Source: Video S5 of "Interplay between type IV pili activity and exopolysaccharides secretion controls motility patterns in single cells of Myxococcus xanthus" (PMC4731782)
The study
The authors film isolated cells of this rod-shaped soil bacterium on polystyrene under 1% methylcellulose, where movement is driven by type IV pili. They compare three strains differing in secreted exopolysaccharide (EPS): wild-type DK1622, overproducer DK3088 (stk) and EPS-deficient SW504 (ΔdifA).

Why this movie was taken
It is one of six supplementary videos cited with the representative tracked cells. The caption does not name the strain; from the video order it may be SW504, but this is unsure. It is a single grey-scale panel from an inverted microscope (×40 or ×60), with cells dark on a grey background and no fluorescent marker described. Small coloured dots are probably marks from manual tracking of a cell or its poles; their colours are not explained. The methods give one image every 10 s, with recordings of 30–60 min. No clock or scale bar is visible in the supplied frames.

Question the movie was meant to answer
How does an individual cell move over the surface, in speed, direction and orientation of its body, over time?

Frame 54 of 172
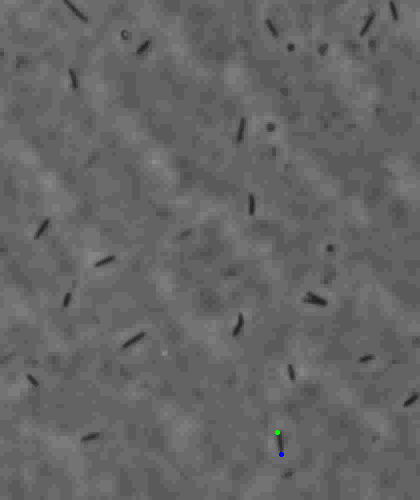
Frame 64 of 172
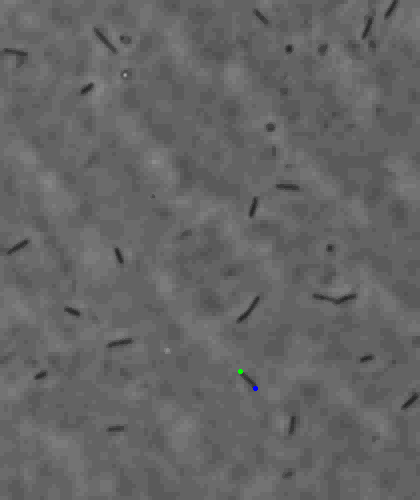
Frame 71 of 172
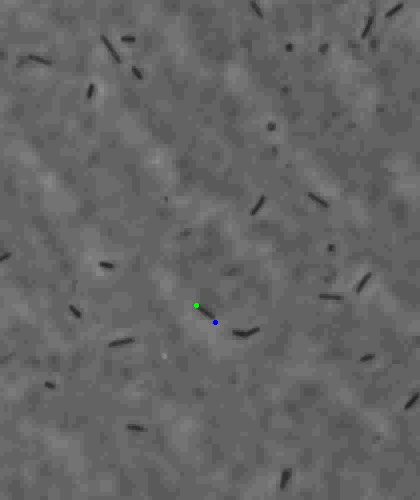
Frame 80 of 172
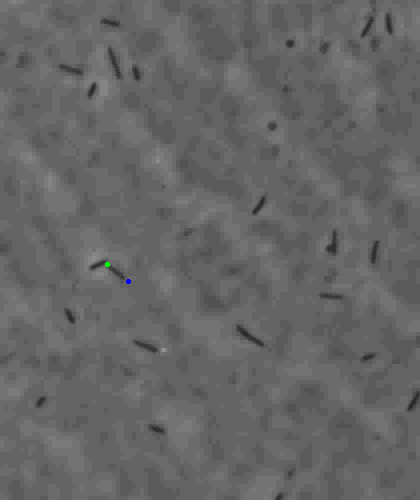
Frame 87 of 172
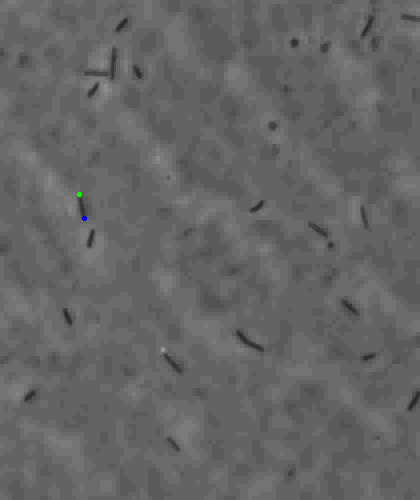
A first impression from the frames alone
A freely pivoting cell becomes nearly locked in orientation after a collision and stays so to the end. Seen: before the hit this rod stays in place but its heading changes by about 100° or more between sampled frames 54, 59, 64, 69, 71 and 74. The runner then displaces it. From frame 87 to 172 it mostly keeps within about 30° of one heading, with a brief larger swing near frame 123. Its projected length stays short. Inference: the encounter turned a loose one-pole tether into a firmer attachment. More of the envelope may have been pressed onto the plastic, both ends may have become stuck, or the passing cell may have left adhesive material. The notes record the displacement and the later stillness, but not this change in swivelling. A contact that changes adhesion for over 10 min would be a cell–cell effect beyond simple drag.

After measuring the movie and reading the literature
Cell had already stopped swinging before being hit
A bacterium that seemed to be pinned in direction by a passing neighbour had already stopped swinging about 80 seconds before the neighbour touched it, and three other cells in the same film made a similar change with no cell touching them.

What would be needed to judge an effect of collisions, many collisions against matched untouched cells, is not available: there is one usable event, and the attachment itself is not imaged. What can be tested is the timing, and it goes against the claim.

The movie shows EPS-deficient SW504 cells, which adhere weakly and of which about 55% are tethered. The first reader proposed that a swinging tethered cell became locked in direction when the marked runner hit it near frame 80. Much of what was seen is there: wide swings at sampled frames before the hit, a displacement of about 31 px, and one general heading afterwards (mean 75°, SD 12.5°) to frame 169, with an excursion at frames 121-126.

Tracking every frame moves the change. The swings lie in frames 63-71. By frame 72 the cell is steady, with the runner still 86 px away and nothing within 42 px of its edge. Turns in frames 72-79 are no different from those after the hit (mean 4.7° against 4.3°, p=0.37, few frames). The cell had also been steady in 56-62. The sampled frames 54-74 mixed these phases. Its length does not stay short either: it returns to 20-22 px by frames 156-169.

The change also happens in other cells. Of seven other tracks in this movie with a loose-to-steady change, three (1, 28 and 50) had no cell touching them when it happened, with edge gaps of about 14-21, 35 and 45 px; one more is probably untouched and three had close neighbours. This shows that contact is not needed in these cells. It gives no rate.

Results against this reading: the pooled comparison of frames 57-79 with those after is significant (p=0.004), the steady run after the hit is longer than any earlier one in this cell or in tracks 1 and 28, and the link between short outline and swinging fails over the whole record. Contact may therefore have prolonged a steady state, which is untested.

The best explanation is spontaneous switching between a tilted tether and a flatter posture; this mechanism is inferred. The wild-type movie, viewed at every frame, and the stk movie, sampled, offer no matching collision. The paper reports tethering but not this cell or such switches. Tethering of SW504 and unaided firming of adhesion in other species are known. No contact-induced change in adhesion should be claimed.

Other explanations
1) Contact or dragging to a new site prolonged an already steady state: about 15%, untested. For: 84 steady frames after, 7-8 before. Against: n=1, a new spot on the plastic; tracks 1 and 28 stayed steady about 55 and 36 frames, though both shorter than 84, and both later had an object within 7-10 px, so only their onset, not their whole run, is contact-free.
2) Contact turned a loose tether firm, as the first reader wrote: about 3%. Against: already steady in 72-79.
3) Pilus contact at a distance before body contact: about 3%, cannot be seen. Against: gap 42 px to any object and 86 px to the runner at frame 72.
4) Adhesive EPS left by the runner: 1% or less; SW504 makes almost none. Other material not excluded.
5) Identity swap in the merge: about 3%. Both outlines are visible in 82-84 and the marked runner leaves.
6) Drift or segmentation artefact: unlikely; the same measurement finds the swings in 63-71.

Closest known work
Nearest: PMC4731782 (source, opened). Same strain, surface and medium; high tethering and weak adhesion reported. Differs: no time course of a tethered cell's heading, no collisions.
PMC3016331 (opened, passages): SW504 cells tether by one end to polystyrene; counted in still frames. Differs: no orientation over time.
PMC5491521 (opened, passages): adhesion firms up within minutes of first contact through multiple tethers, without collisions; other species.
PMC5385500 (opened, passages): model of P. aeruginosa pili giving moving or trapped states; other species, model.
Six searches gave no paper on a collision changing a neighbour's tether. Left as new: nothing about collisions; only the unreported detail that some cells here pass from swinging to steady untouched.

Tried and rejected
Pooled before/after test: significant (p=0.004) but driven by turns in frames 63-72. Fixed-pole estimate: no pole clearly fixed, so a one-pole tether could not be shown. Length against turn: holds before contact, fails over the whole record. Base rate: 22 tracks were stationary for 30 frames or more, but these include debris and broken tracks, so no rate of locking was calculated. Tracks 0, 29 and 31 dropped as uncontacted controls because of near neighbours. Frames 21-53 not used as baseline: the target merges with another cell in 45-49 and its earlier identity is unsure. Frames 170-172 are a second merge.

